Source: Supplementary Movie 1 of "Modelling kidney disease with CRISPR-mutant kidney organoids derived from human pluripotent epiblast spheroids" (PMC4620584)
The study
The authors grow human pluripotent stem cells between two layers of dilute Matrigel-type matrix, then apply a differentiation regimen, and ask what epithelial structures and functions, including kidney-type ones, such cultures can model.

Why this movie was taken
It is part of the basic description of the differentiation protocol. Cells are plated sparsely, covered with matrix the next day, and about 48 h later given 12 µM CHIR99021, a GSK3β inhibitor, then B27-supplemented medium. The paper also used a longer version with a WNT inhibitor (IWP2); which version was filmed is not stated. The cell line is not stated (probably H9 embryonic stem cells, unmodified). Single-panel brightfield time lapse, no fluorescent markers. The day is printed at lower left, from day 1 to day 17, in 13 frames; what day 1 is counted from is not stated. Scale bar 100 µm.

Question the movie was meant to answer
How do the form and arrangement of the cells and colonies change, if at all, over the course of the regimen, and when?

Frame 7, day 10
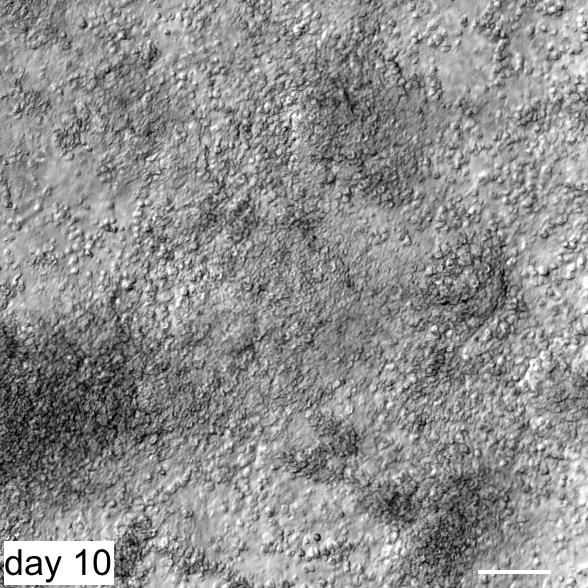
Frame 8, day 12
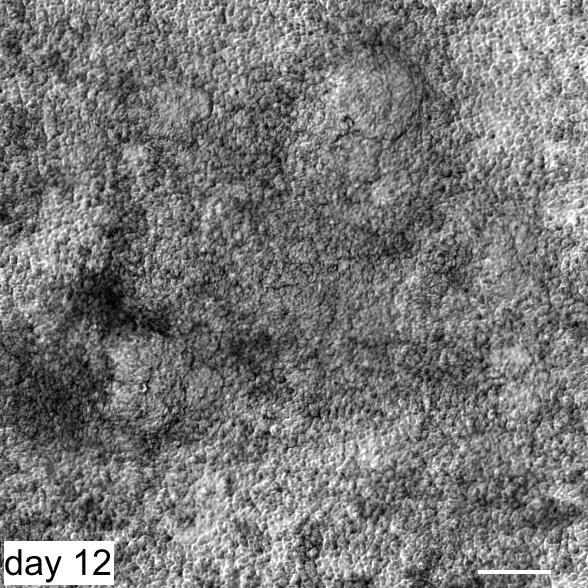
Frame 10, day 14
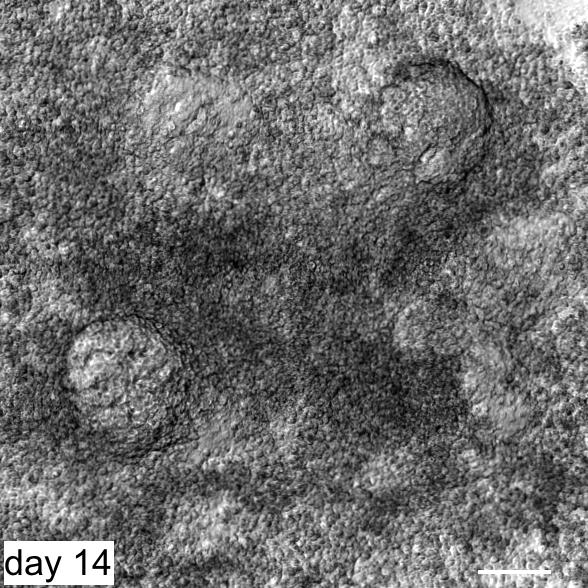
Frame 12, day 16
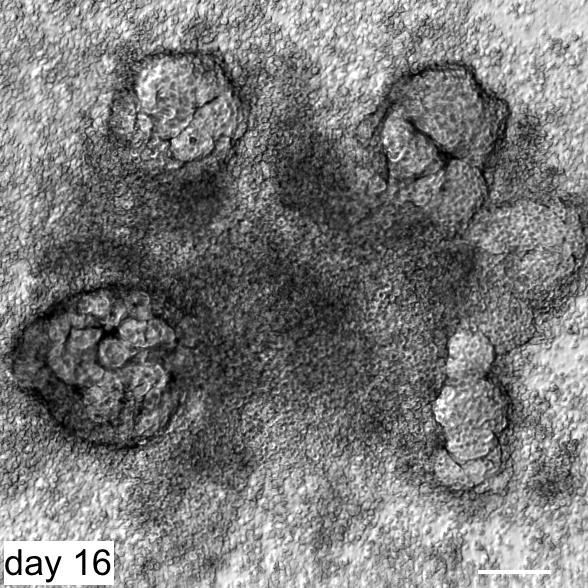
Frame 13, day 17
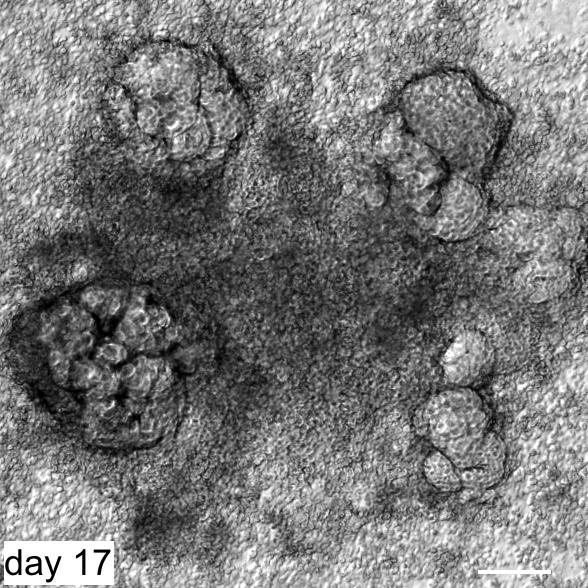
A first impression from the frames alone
The most advanced organoid grows almost entirely in one direction, into the site of the former dense mass. Frames: at day 12 the domain lies at the edge of the opaque mass. From day 12 to day 17 its border away from the mass stays at nearly the same place. The border facing the mass advances by roughly 130 µm (my estimate from the close-ups), and the outer rim ends in a blunt point on that side. The mass loses its opacity over the same days. Knowledge: an epithelium growing by division alone, in uniform surroundings, should expand on all sides, whereas nephron progenitors are known to join a forming nephron over time. Inference: the organoid may recruit or consume cells of the condensation at one face. Alternatives are easier growth into softer tissue, or unmasking of a body already buried in the mass. The notes described only an edge position and overall growth.

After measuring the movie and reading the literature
Kidney organoid spreads unevenly after neighbouring mass fades
One kidney-like organoid of the five in view spreads mostly to the left over about five days, but the dark clump on that side has largely faded before the organoid gets there, so the movie does not show whether the clump's cells feed the organoid.

First, the limits. This concerns one organoid of the five in view. Its borders were read by eye, an automatic tracer failed, no cell can be followed between daily frames, and days 10 and 12 cannot be registered. Recruitment therefore cannot be tested here.

The lower-left organoid does enlarge unevenly. Its width goes from about 104 to 261 µm over days 12-17. The still right border is partly an effect of about 18 px of leftward image drift: corrected, the left rim advances about 118 µm and the right about 39 µm. Registered to the other organoids over days 13-17, the left exceeds the right in 15 of 15 reference choices, although the size varies from +81/+42 to +179/-57 µm. Upward growth is less certain (8 of 9). The far border is also ill-defined, because a tail on that side blurs after day 13. 'Almost entirely in one direction' is therefore too strong.

What advances is not one border. The lobed body moves about 58 µm and nearly stalls after day 15; the rest is a darker zone within a new rim. The opaque mass is gone at all three thresholds by day 14, and about two thirds of the rim advance follows. I first stressed a clear gap at day 13, but it exists only at the strictest threshold. A second dense mass, at lower right, was no longer dark by day 12 and no organoid is seen at its site, which suggests that masses can fade without being consumed, subject to the failed day 10-12 match.

I also tested my own mechanism, outward movement from the thickening centre. It failed: 3 of 5 organoids move outward and 2 of 5 inward. What remains is that organoids shift relative to one another by tens of micrometres, so some of the asymmetry may be displacement. Unmasking probably explains part of the first step, since the day-12 left edge coincides with the shadow and has no rim.

The source paper reports that folds form by day 10 and become translucent organoids, with SIX2-positive mesenchyme beside tubules, and names lineage tracing as a limitation. Its supplement shows neural clusters beside organoids too, so the identity of this mass is unknown. I found no mention of growth direction in what I read. Localised progenitor recruitment is described in fetal kidney. Neither other movie can test the case. Photoconverting the fold at day 10, with z-stacks and fixed beads in many organoids, would decide it.

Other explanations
1. One-sided recruitment or consumption of the mass (first reader): about 20%. FOR: place and period overlap in 1 of 1 case; SIX2+ mesenchyme lies beside tubules, and SIX2 mRNA is highest at day 14 of the days sampled. AGAINST: about two thirds of the advance follows loss of opacity; a second mass faded without an organoid. Mass identity is unknown: these cultures also hold TUJ1+ neural clusters beside organoids. Early or non-opaque recruitment is not excluded. 
2. Unmasking or focus change as main cause: about 25%. FOR: the day-12 left edge coincides with the shadow and has no rim; the far-side tail fades; focus is uncontrolled. AGAINST: the left edge is visible at days 13-14 and the outline still moves afterwards. 
3. Image drift as main cause: about 5%. It gives about 18 px of roughly 103 px raw left advance and cannot create the width gain, but hides part of the right-side growth.

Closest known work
Nearest: PMC4620584 (source, opened). Same culture; reports folds becoming organoids and SIX2+ mesenchyme beside tubules. Left as new: only the unequal left and right advance and its timing against the fading mass, in one organoid. 
PMC12909212 (passages read): fetal human kidney histology; progenitors are recruited at a particular place before nephron shaping; fixed tissue, no organoid. 
PMC5358112 (passages read): fixed-z confocal time lapse of kidney rudiments and organoids; a method that could test this; no such growth in the passages read. 
PMC7616043 (search opening only, a check, not opened): PAX8 in human renal epithelialisation; nothing on direction. 
Progressive recruitment into the nephron is established knowledge from memory; searches aimed at it did not return that primary paper.

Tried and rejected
Outward movement from the thickening centre as the cause: rejected, 3 of 5 outward and 2 of 5 inward. Clean day-13 gap between mass and organoid: weakened, because it holds at threshold 0.75 but not at 0.80-0.85. Upper-right organoid as a clean comparison: it moves right but also downward, so its net movement is inward; kept only as evidence of displacement. Automatic rim tracing: failed. Brightness and texture maps: no closed contour. Cell-scale registration: failed before days 16-17; day 10 to 12 failed at every scale; earlier attempts gave an error or no output. Other movies: not comparable.

